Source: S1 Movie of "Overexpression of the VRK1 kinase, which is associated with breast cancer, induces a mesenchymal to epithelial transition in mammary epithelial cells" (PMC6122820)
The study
The authors make MCF10A cells (non-transformed human mammary epithelial line) that stably overexpress 3XFLAG-tagged VRK1, a mainly nuclear kinase, or a kinase-dead version (D177A), and test what this does to migration, spreading, invasion, epithelial and mesenchymal markers, and growth in 3D culture.

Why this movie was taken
It is the control of a three-movie set testing movement of an epithelial sheet. The cells carry the empty lentiviral vector; the other two movies show VRK1 and kinase-dead VRK1 cells. A confluent monolayer was scratched with a 200 µl pipette tip, washed, and filmed along the wound. Single greyscale panel, unlabelled cells, no fluorescent marker; black side bars are padding. 10X; the caption says one image every 30 min for 18 h. The file holds more frames than that implies, so time per frame is uncertain. No clock or scale bar is seen in the frames checked.

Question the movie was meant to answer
In control cells, what happens to the scratch and to the cells along its two edges over the recording, and how fast?

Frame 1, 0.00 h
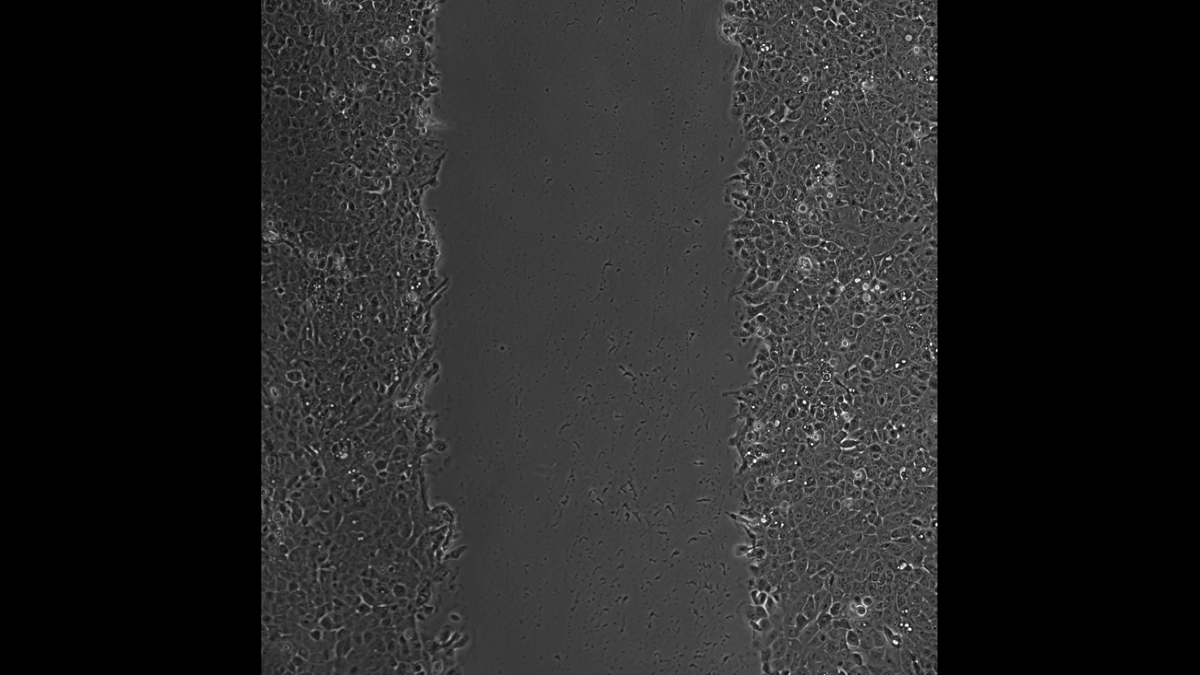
MCF10A cells are non-transformed mammary epithelial cells that grow as a packed sheet, held together by E-cadherin junctions and anchored to their matrix by integrins. Contact on all sides restrains their movement. In other scratched epithelia, losing neighbours frees cells at the edge to polarise: Rac and Arp2/3-driven actin assembly pushes out lamellipodia, new adhesions give traction, and junctions pass the pull to rows behind, so the sheet advances together. In MCF10A, EGF-family signalling through ERK strongly supports this. These empty-vector cells set the baseline speed and cohesion against which VRK1 and its kinase-dead form will be judged.

Here the sheet has just been wounded and has not yet visibly responded. Two confluent banks of cobblestone cells, many with visible nuclei and nucleoli, face each other across a gap a little over two-fifths of the imaged width. No intact spread cells remain in it, only small fragments, probably cell or matrix remnants left by the tip. The margins are ragged, with phase-bright, retracted or rounded cells and a few thin spikes. I read these as torn, recoiled cells more than active protrusions, since broad flat lamellipodia are not evident. Small bright round bodies over the sheet are probably dead or loosely attached cells, or vacuoles.

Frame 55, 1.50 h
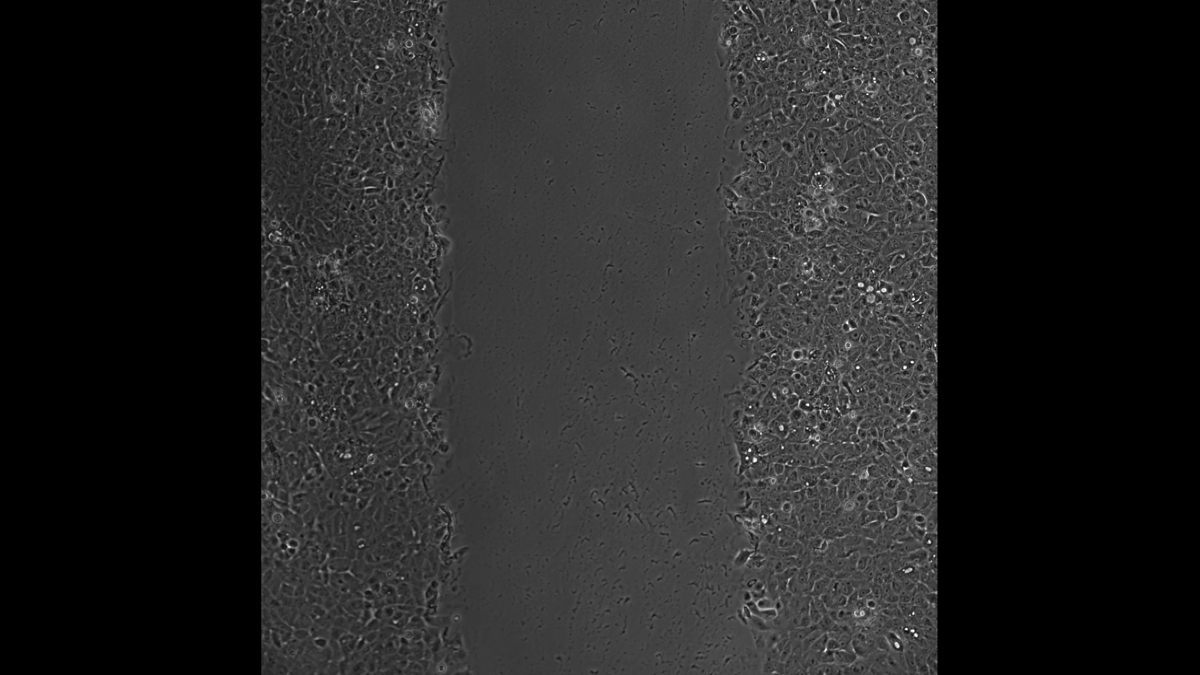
The cells on both margins have gone from recoil to active spreading, the first step of closure. Torn, phase-bright edge cells have flattened, and thin, low-contrast skirts of cytoplasm now reach into the gap along much of both fronts. The most distinct is a ruffled skirt halfway down the left margin, which stands out from about 1 h and then grows; others line the upper and middle right bank. These are probably lamellipodia, with Rac and Arp2/3-driven actin pushing the membrane out while new integrin adhesions hold it down. The change builds over three half-hour updates.

The gap has narrowed by only about 5%, and the fragments in it have stayed put, so the edges really advanced. Most of that gain comes from edge cells spreading, as cell bodies a few rows back have moved little. Deep in the right bank, cells even shift slightly away from the wound, perhaps continued relaxation of the cut sheet. No cell has broken away, so cohesion holds. A cluster low on the right margin remains thick and bright, perhaps more damaged. A few rounded cells within the sheet could be mitotic or dying.

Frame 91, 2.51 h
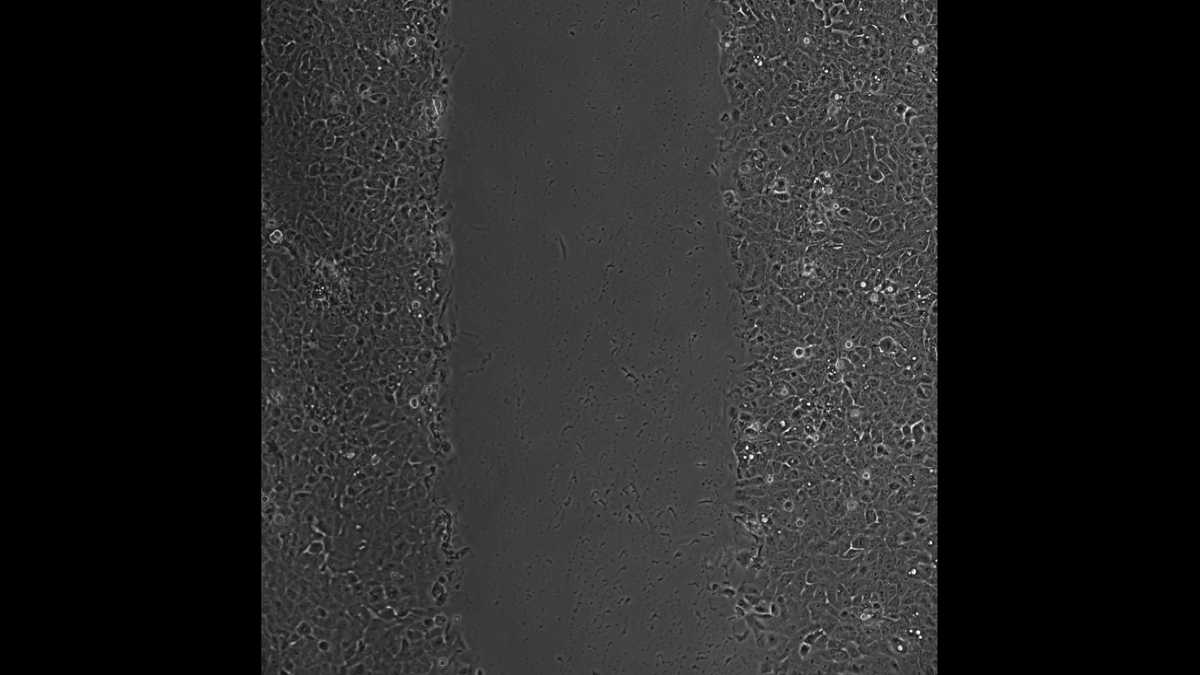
The two margins are still spreading slowly as continuous sheets, and the edge is becoming more even. Thin cytoplasmic skirts persist along both fronts, and the ruffled one halfway down the left margin has widened into the largest, marking a site of sustained protrusion. On the right bank, skirts have partly filled the notch midway along the wound, so lagging edge cells are catching up. The gap has narrowed by only a few percent more while the fragments on its floor held position. Cell bodies have begun to follow just behind the left front, where the first few rows make a slow net advance, but deeper left rows mostly reshape and shuffle in place and deep right rows still slip slightly away. That suggests pull from the front is only starting to reach them through cell junctions.

The thick cluster low on the right margin has loosened, with processes and a small clump reaching toward the gap, perhaps damaged cells re-adhering. The elongated body newly seen in the gap is probably drifting debris, as no cell visibly left the sheet to form it.

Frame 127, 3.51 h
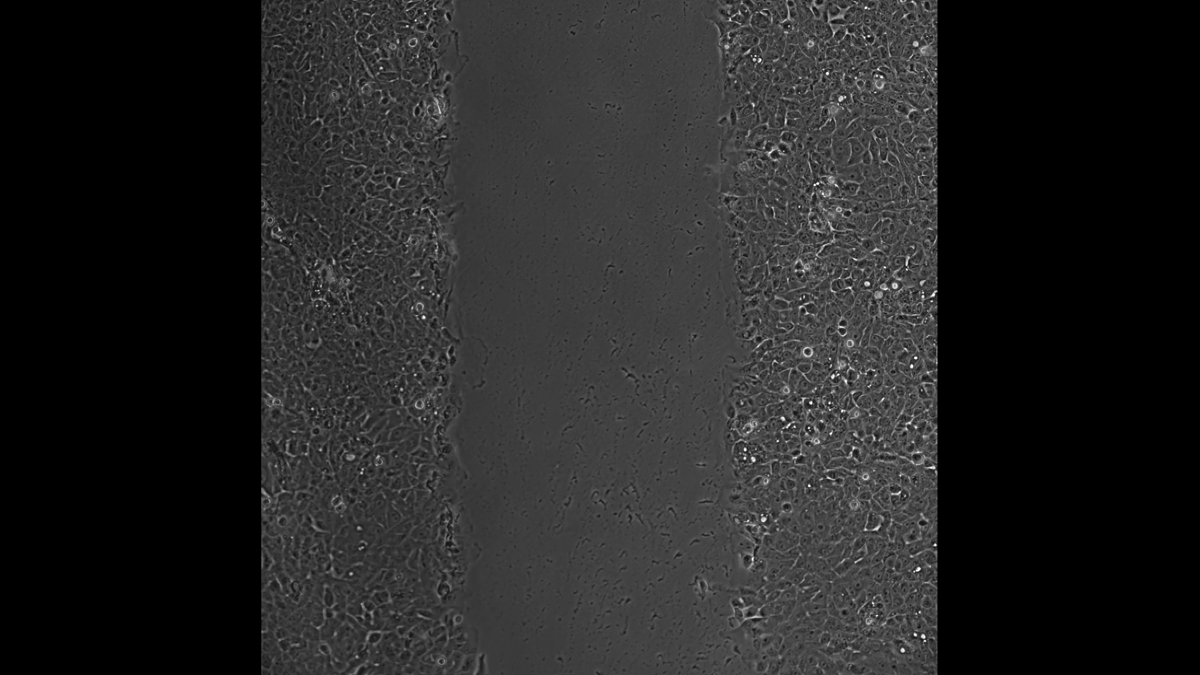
Both fronts keep advancing as cohesive sheets, still slowly. Edge cells extend low, flat skirts, probably actin-driven lamellipodia, and the left margin's dark scalloped band now has a fairly continuous thin border ahead of it; some of that band is crinkled material that is probably wound debris riding on the edge. The gap has lost only a few percent more width, while most small fragments on its floor have held still. Behind the left front, a slow drift toward the wound is now measurable but fades within several rows. Deep in the right bank, cells still slide slightly away from the wound, so coordinated pull has not yet reached them.

The damaged patch low on the right margin is the exception to this cohesion. A small body near it has shifted into the gap and now lies just ahead of the front, perhaps a loosely attached cell starting to crawl, or a remnant. Within the right bank, a newly visible pair of rounded bodies may be daughters of a recent division, though I cannot trace the parent cell. The elongated body in the gap has vanished, supporting my reading of it as drifting debris.

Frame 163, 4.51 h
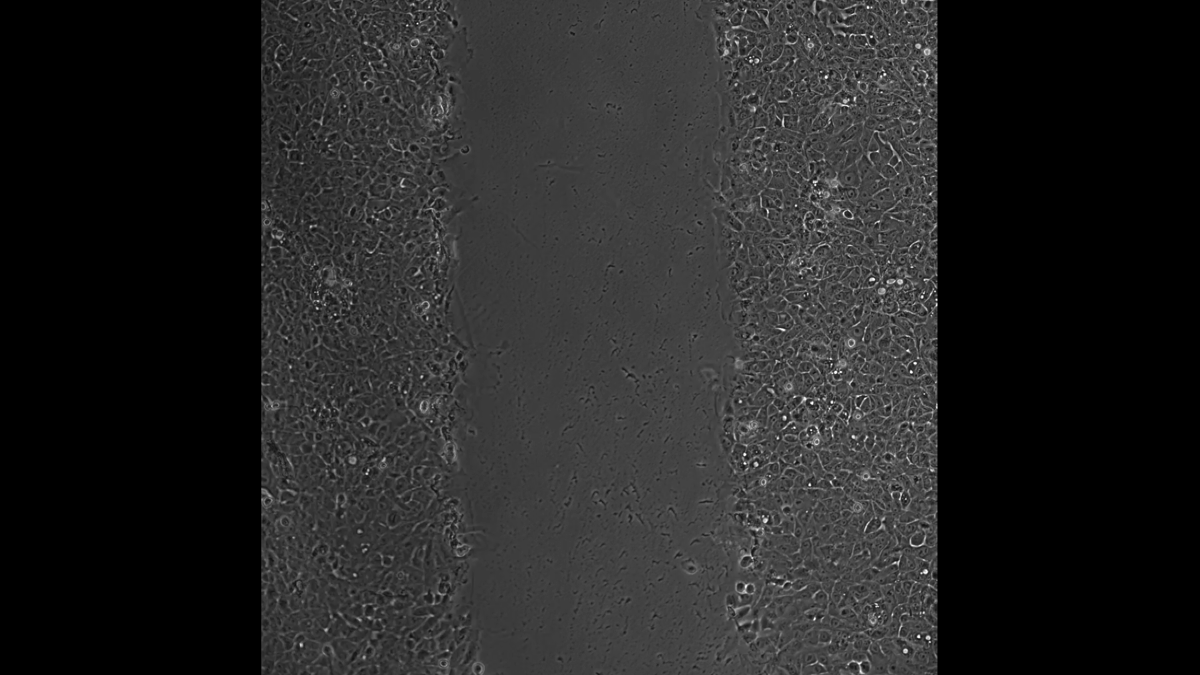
Both sheets are still closing slowly by low, flat spreading at the front. The gap lost only a few percent more width, while the fragments on its floor kept their places. Thin borders persist ahead of both margins. Halfway down the wound, edge cells on both sides put out irregular processes, and the left one has changed shape since the last view, so protrusions are being remodelled, probably by actin turnover while new adhesions are tested. No broad finger led by a single cell has formed. In the left bank, slow drift toward the wound has spread to rows farther back, as expected if pull passes from cell to cell; the deepest left rows are still, and deep right rows still slip away.

The body ahead of the low right margin moved farther into the gap over both half-hour steps. This favours a weakly attached crawling cell, though a loose remnant is not excluded. Several rounded cells now sit in the damaged patch behind it, including a close pair that could be daughters or detaching cells. The earlier pair within the right bank is no longer evident, consistent with daughters flattening but not proof of division.

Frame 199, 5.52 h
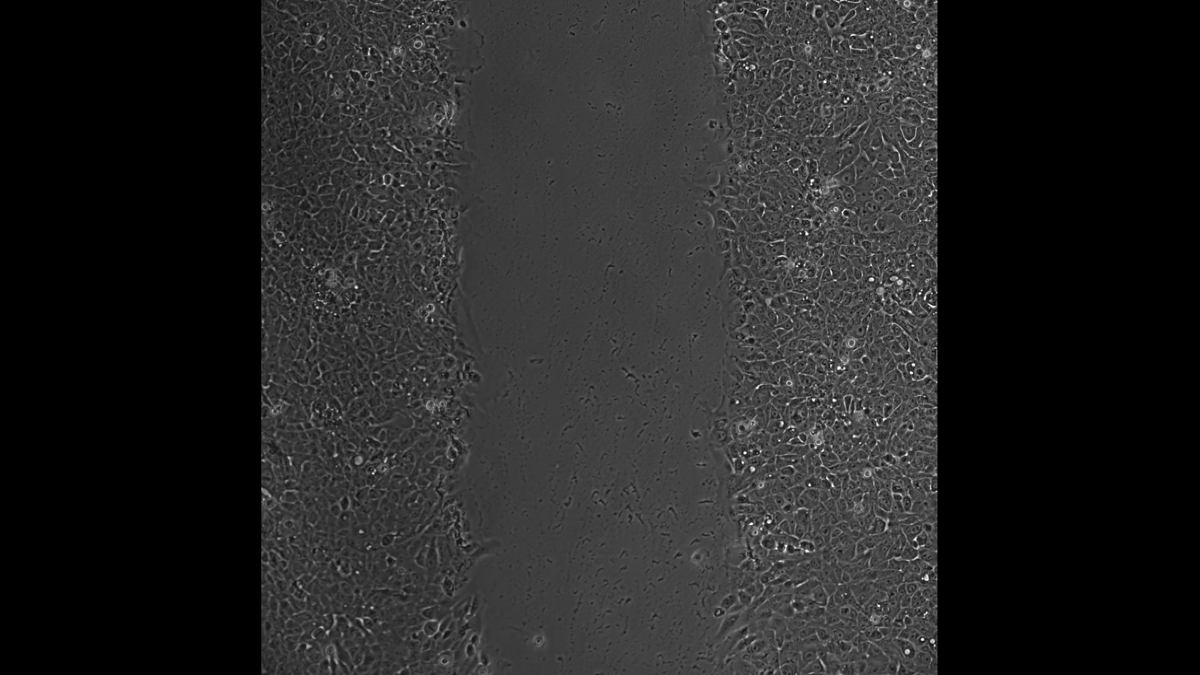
The damaged stretch low on the right margin is rejoining the sheet. Its close rounded pair disappeared by the first of two half-hour updates, and elongated cells now slant toward the gap there. These are probably cells rebuilding adhesions and polarising toward free space. The pair may have flattened, as daughters or recovering cells would, or simply detached.

Elsewhere the fronts still creep forward as sheets, taking only a few percent more of the gap. The left edge sends out a broad, thin skirt near the top, probably a lamellipodium, and dark edge material farther down lies closer to the gap, so bodies are following their protrusions. Drift toward the wound now extends well back into the left bank, fastest near the edge. In the right bank it involves the nearest rows, and the outward slide farther back has nearly stopped.

The body ahead of the right front has shifted back toward the margin and looks round without visible processes, which weakens my crawling-cell reading; a loose cell or remnant now seems likelier. Another round body newly seen low in the gap may be floating or loosely attached. A row of rounded cells has appeared within the right bank, with cause unclear.

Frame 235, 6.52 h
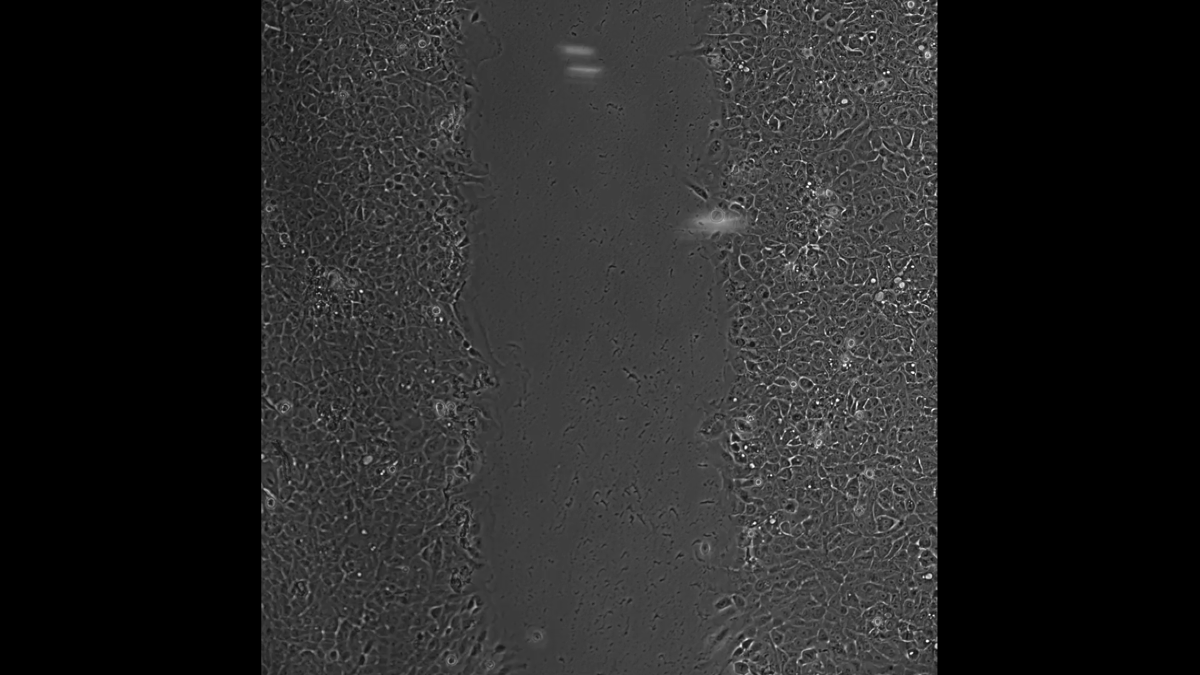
The left front gained more ground than the right this hour, so the sheets are advancing unequally while the gap loses roughly another 5–10% of its width. On the left, dark edge-cell bodies have moved forward along much of the margin, and halfway down a thin, broad skirt, probably a lamellipodium, reaches well ahead of them. Bodies following protrusions suggests adhesion and contractility are turning spreading into real translocation. Drift toward the wound now reaches the deepest rows in view on the left and well back on the right, where cells had earlier slid outward. It is slower with distance from the edge, as expected if pull passes back through junctions; in other wounded sheets coordinated motion also spreads backward from the front (PMC4109844).

The right front barely moves along its middle but is more irregular. In its upper part an elongated edge cell leans into the gap with a process ahead of it, above a rounded neighbour that could be mitotic or loosening; drifting out-of-focus material now partly hides that neighbour. Lower down, a cell is spreading beyond the margin.

The body ahead of the lower right margin has become oval, reopening the possibility of a weakly attached cell. The round body low in the gap has stayed put, so it is probably attached. The row of rounded cells in the right bank is gone.

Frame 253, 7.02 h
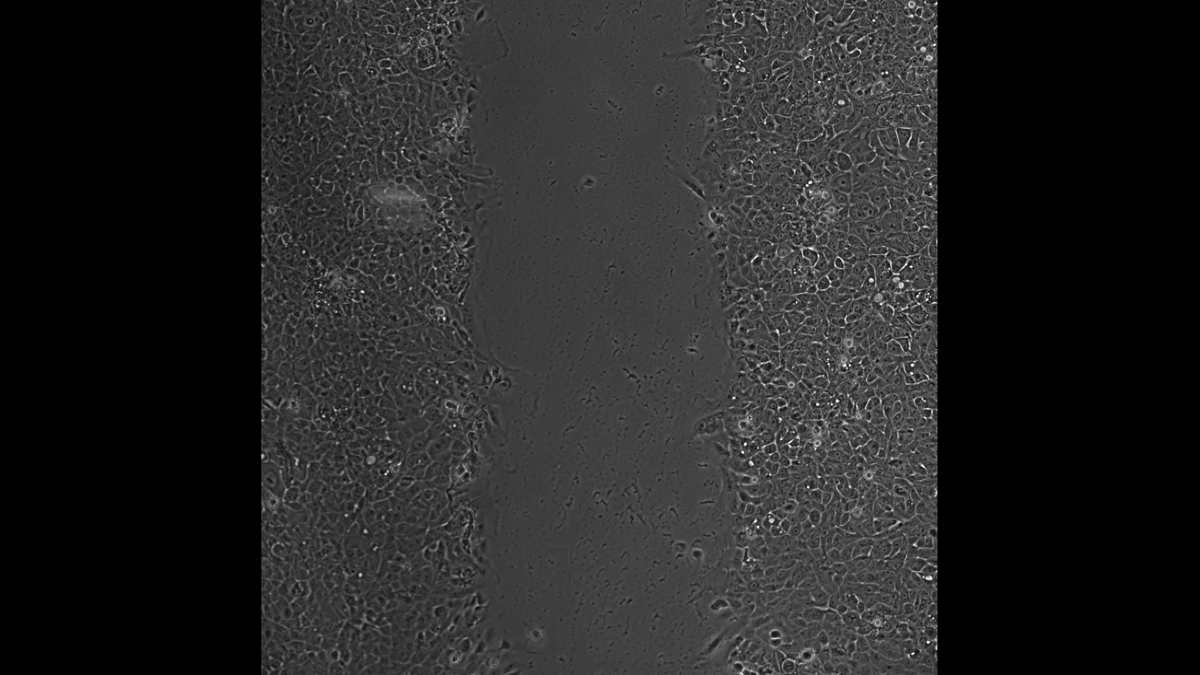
Both sheets keep creeping forward with their cohesion intact, but the clearest change is in individual edge cells. In the upper part of the right front, the elongated cell has stretched a longer, thinner process into the gap while its rear stays at the margin. It is probably polarising, with actin-driven extension at the front and junctions or adhesions still holding it behind. Another edge cell farther up has also lengthened its process. On the left, the broad skirt near the top has spread a little farther, but the gap has narrowed only slightly.

Where the oval body lay ahead of the lower right margin, two round bodies now sit close together. Division of a weakly attached cell could explain this, as could a second loose cell arriving. Other round bodies newly seen in the gap are probably loose cells or debris. With the drifting material gone, the rounded neighbour of the elongated cell looks small, bright and irregular, so mitosis, blebbing or detachment all remain possible.

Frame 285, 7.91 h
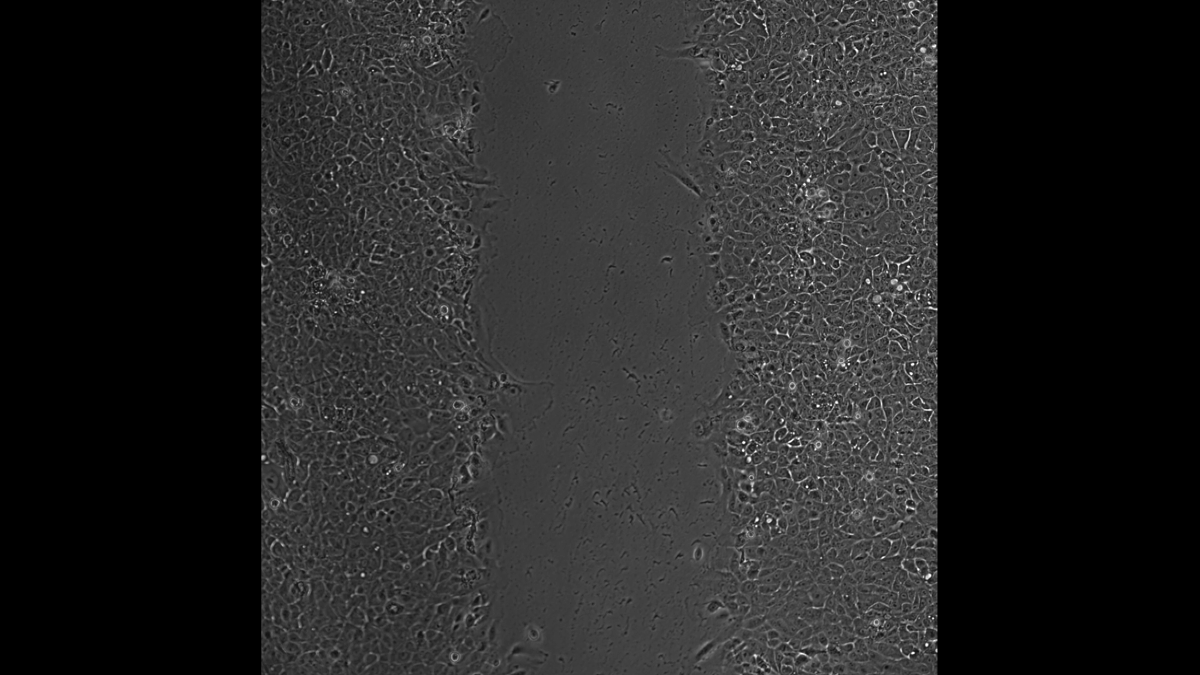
The left front is developing a local lead halfway down the wound. A small cluster of edge cells there has moved forward, extending a longer thin process and a broad, low skirt, probably a lamellipodium, while cells just behind are stretched and aligned toward it. This resembles an early migration finger, in which leading cells probably pull followers through cell junctions, though it is still short. It has grown where a broad skirt has stood since the first hours, so long-lived protrusion may have picked out this site. Elsewhere the fronts creep forward, narrowing the gap by only a few percent, and rows behind both fronts keep drifting toward the wound, more slowly with depth.

In the upper right front, the elongated cell's body has now followed its process farther into the gap, so extension is becoming translocation, with its rear still near the margin. Its rounded neighbour is no longer distinct, having flattened or detached. Low on the left, an elongated body newly lies just beyond the edge, perhaps an emerging cell.

Only one oval body remains where two sat ahead of the lower right margin, which weakens the division reading and favours a transient loose neighbour.

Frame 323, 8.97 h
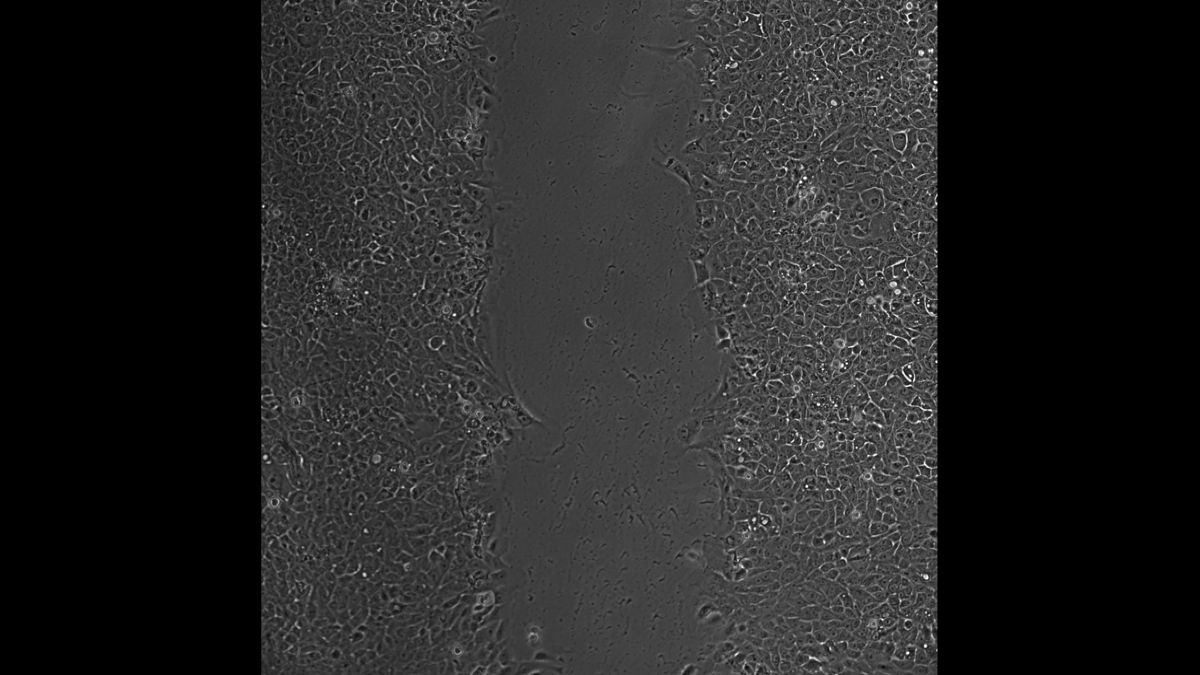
The right front, which had lagged, is now advancing as a sheet. In its upper part, neighbours have filled in beside the elongated cell, whose body has moved forward and broadened. Stretched cells with concave outer borders now line the middle of this margin, suggesting junctional tension. Among them, a dark, compact edge cell seen after the first update is two lobes by the second, probably a division. Overall the gap narrows by roughly 5–10%.

The left finger has gained cell bodies while its long thin process has shortened. Its tip is little farther into the gap and now points down the wound, with a smooth arc of edge above it, perhaps under actomyosin tension. Across from it, right-edge cells fan out with a broad protrusion, probably a lamellipodium, narrowing the gap most here.

The oval body ahead of the lower right margin darkened, then flattened and put out processes by the second update. This favours a living cell that has re-adhered, so "remnant" now looks wrong. Low in the gap, off the left margin, the stationary round body becomes bright-rimmed and then a close pair, probably dividing too.

